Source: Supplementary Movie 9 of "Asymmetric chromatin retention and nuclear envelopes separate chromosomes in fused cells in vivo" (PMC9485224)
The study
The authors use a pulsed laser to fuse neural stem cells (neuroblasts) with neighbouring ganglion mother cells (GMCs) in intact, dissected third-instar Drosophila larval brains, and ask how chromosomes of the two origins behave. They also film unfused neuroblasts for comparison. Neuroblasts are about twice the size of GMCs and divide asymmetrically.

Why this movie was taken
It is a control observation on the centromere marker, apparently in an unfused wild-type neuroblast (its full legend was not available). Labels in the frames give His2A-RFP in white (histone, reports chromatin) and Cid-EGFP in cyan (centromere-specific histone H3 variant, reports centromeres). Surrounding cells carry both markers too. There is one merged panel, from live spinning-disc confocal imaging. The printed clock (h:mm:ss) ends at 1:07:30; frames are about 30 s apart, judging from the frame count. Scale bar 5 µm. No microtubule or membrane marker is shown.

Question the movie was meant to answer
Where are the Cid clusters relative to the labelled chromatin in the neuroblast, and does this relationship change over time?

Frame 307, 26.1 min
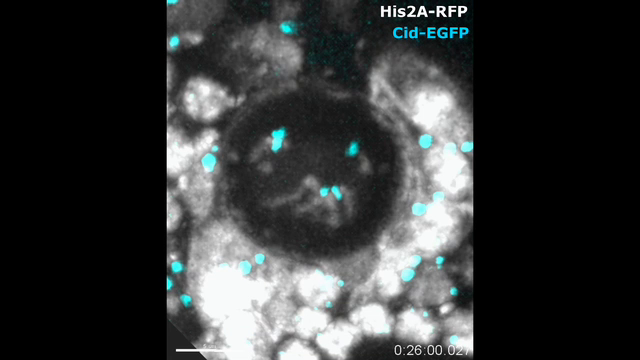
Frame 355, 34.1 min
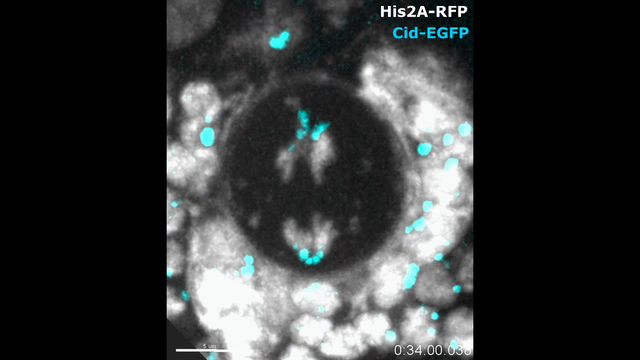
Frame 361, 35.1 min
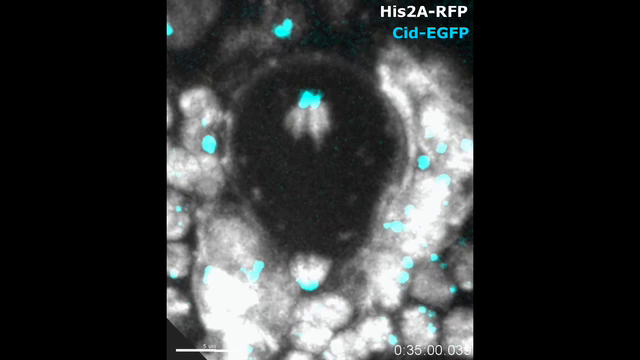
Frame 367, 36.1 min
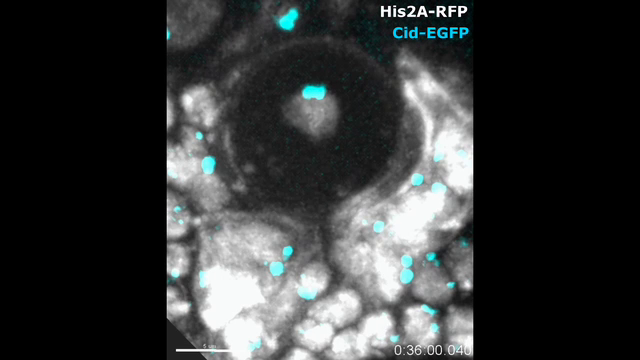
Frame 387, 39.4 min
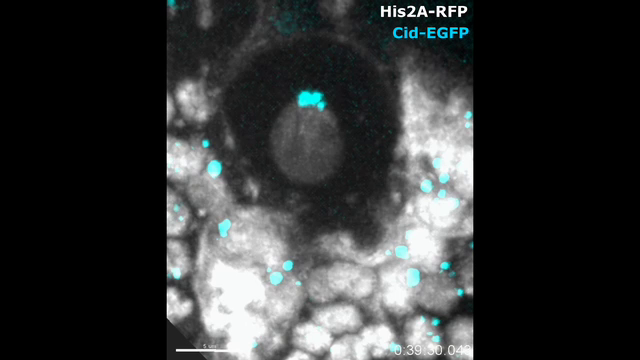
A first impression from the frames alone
Cid looks stronger on the stem-cell-fated sister set than on the GMC-fated set. Seen: in the 32.7 min plate the apical-side Cid patch is broad and bright, while the basal-side spots are tiny. At 34.1-35.1 min the neuroblast set carries a larger Cid mass than the thin GMC crescent. Established: unequal sister centromere CENP-A between daughters has been reported in other Drosophila stem cells, such as male germline stem cells. Inference: neuroblasts might also partition Cid or kinetochore size unequally. Focus, plate tilt and saturated GMC His2A could produce the same look.

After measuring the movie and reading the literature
Unequal centromere signal is probably a display effect
In one dividing fly neural stem cell the centromere marker looks stronger on the chromosomes kept by the stem cell, but bright white chromatin hides part of it on the other set, and the authors' centromere-only pictures of the same division show two similar sets.

When a Drosophila neuroblast divides, one set of sister chromosomes stays in the stem cell and the other goes to the small ganglion mother cell. The first reader saw more of the centromere histone Cid on the stem-cell set and asked whether neuroblasts, like germline stem cells, share it unequally. The proper test, raw Cid summed through z, cannot be run on these movies.

The look is there in the merge: the apical set shows more cyan in 8 of 8 images of this one division, from 1.35 times at frame 352 to 2.9 at 361 and 9.2 at 370. A fixed molecular difference should not grow sevenfold in three minutes. What also grows is the white signal under the basal centromeres, from a mean of 65 to 177, while the apical side stays at 37-60. Colours add on an 8-bit scale, so bright white hides cyan. Placing the apical Cid map on the basal chromatin and clipping it shows the size of this loss: about 10% at 352-355, a third to a half at 358-361, about two thirds at 370. That is real but not enough. An excess of 1.2-1.3 remains in early anaphase, and up to 3.4 at frame 370.

The strongest evidence is the authors' own figure. Supplementary Fig. 6b shows what appears to be the same division with Cid alone. At 6:00 and 7:30, matching frames 352 and 361, the two sets look alike in 2 of 2 panels, with the basal perhaps brighter at 6:00. This is read by eye from stretched contrast.

The one like-for-like control, unfused Movie 8, cuts both ways. It leans apical in 7 of 7 images at frames 481-499 (1.2-2.9), where clipping cannot be the reason, yet it is 0.7-0.98 in metaphase and about 1.0 in telophase. Sister amounts should not wander so in one division, so focus and threshold are the likely cause (inference; z steps 0.75-1 µm). Hybrid Movie 12 is below 1 in 5 of 5 images; Movie 13 leans apical in 4 of 5, with saturation.

The paper compares Cid of neuroblast and GMC origin in fused cells, without difference, but not sister sets. The nearest opened paper, PMC8136707, states 1.2-1.5-fold inequality in germline stem cells; my searches found no neuroblast test.

Seen: unequal cyan in the merge, similar sets in the Cid-only panels. Untested: what makes the remainder, and whether a true difference of 20-30% exists. I score this as a probable artefact.

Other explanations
1) Focus, plate tilt or display threshold as the main cause rather than clipping (part of the 80% above; I cannot apportion it). For: Movie 8's drift from 2.9 to 1 and large changes of spot signal between time points. Against: untestable without z.
2) True unequal Cid between sisters, about 7%. For: residual 1.2-1.3 in early anaphase, Movie 8 apical in 7 of 7 anaphase images, published 1.2-1.5-fold in germline stem cells. Against: Cid-only panels of this division, Movie 8 metaphase 0.7-0.98 and telophase about 1, Movie 12 below 1 in 5 of 5 images (a hybrid, so a weak test). 
3) Tighter packing or different orientation of centromeres in the small daughter with equal totals, about 13%: the basal set is a thin crescent on compact chromatin. It changes shape, not amount.

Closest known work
PMC8136707 (opened at passages) is nearest: it states 1.2-1.5-fold more CID on stem-side sisters in male and female germline stem cells, and CENP-C about 1.4-fold. Same idea; different stem cell, intensity data on dozens of cells. 
PMC8564616 (review, opened): 20% more CID in female and about 50% in male germline stem cells; old/new CID asymmetry in intestinal stem cells; no neuroblast case in the passages read. 
PMC12993947 (not opened, search entry only): a published exchange on whether histone inheritance in fly stem cells is asymmetric. 
Left as new: only the untested question for neuroblasts. Checks returned no such test, within the openly licensed literature.

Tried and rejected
Clipping as the whole explanation: rejected, an excess of 1.2-3.4 remains after correction in 8 of 8 images. Threshold choice (20, 30, 60): direction unchanged. Repeated frames as extra evidence: rejected, each image is held for 3 frames. Bleaching: not a cause, both sets share a frame (inference). Movie 8 anaphase as a full repeat: not accepted, because the same cell is at or below 1 in metaphase and telophase. Movie 8 ratios of 0.5 at the end: not used, the window cut the apical set or took in neighbours; the blob list gives 0.7-1.0. Movie 12 frame 635 ratio of 5.6: the row split was misplaced, discarded. Movie 13 late ratios up to 2.04: basal foci leave the window and pixels saturate. Quantifying Supplementary Fig. 6b: not done, only viewed.

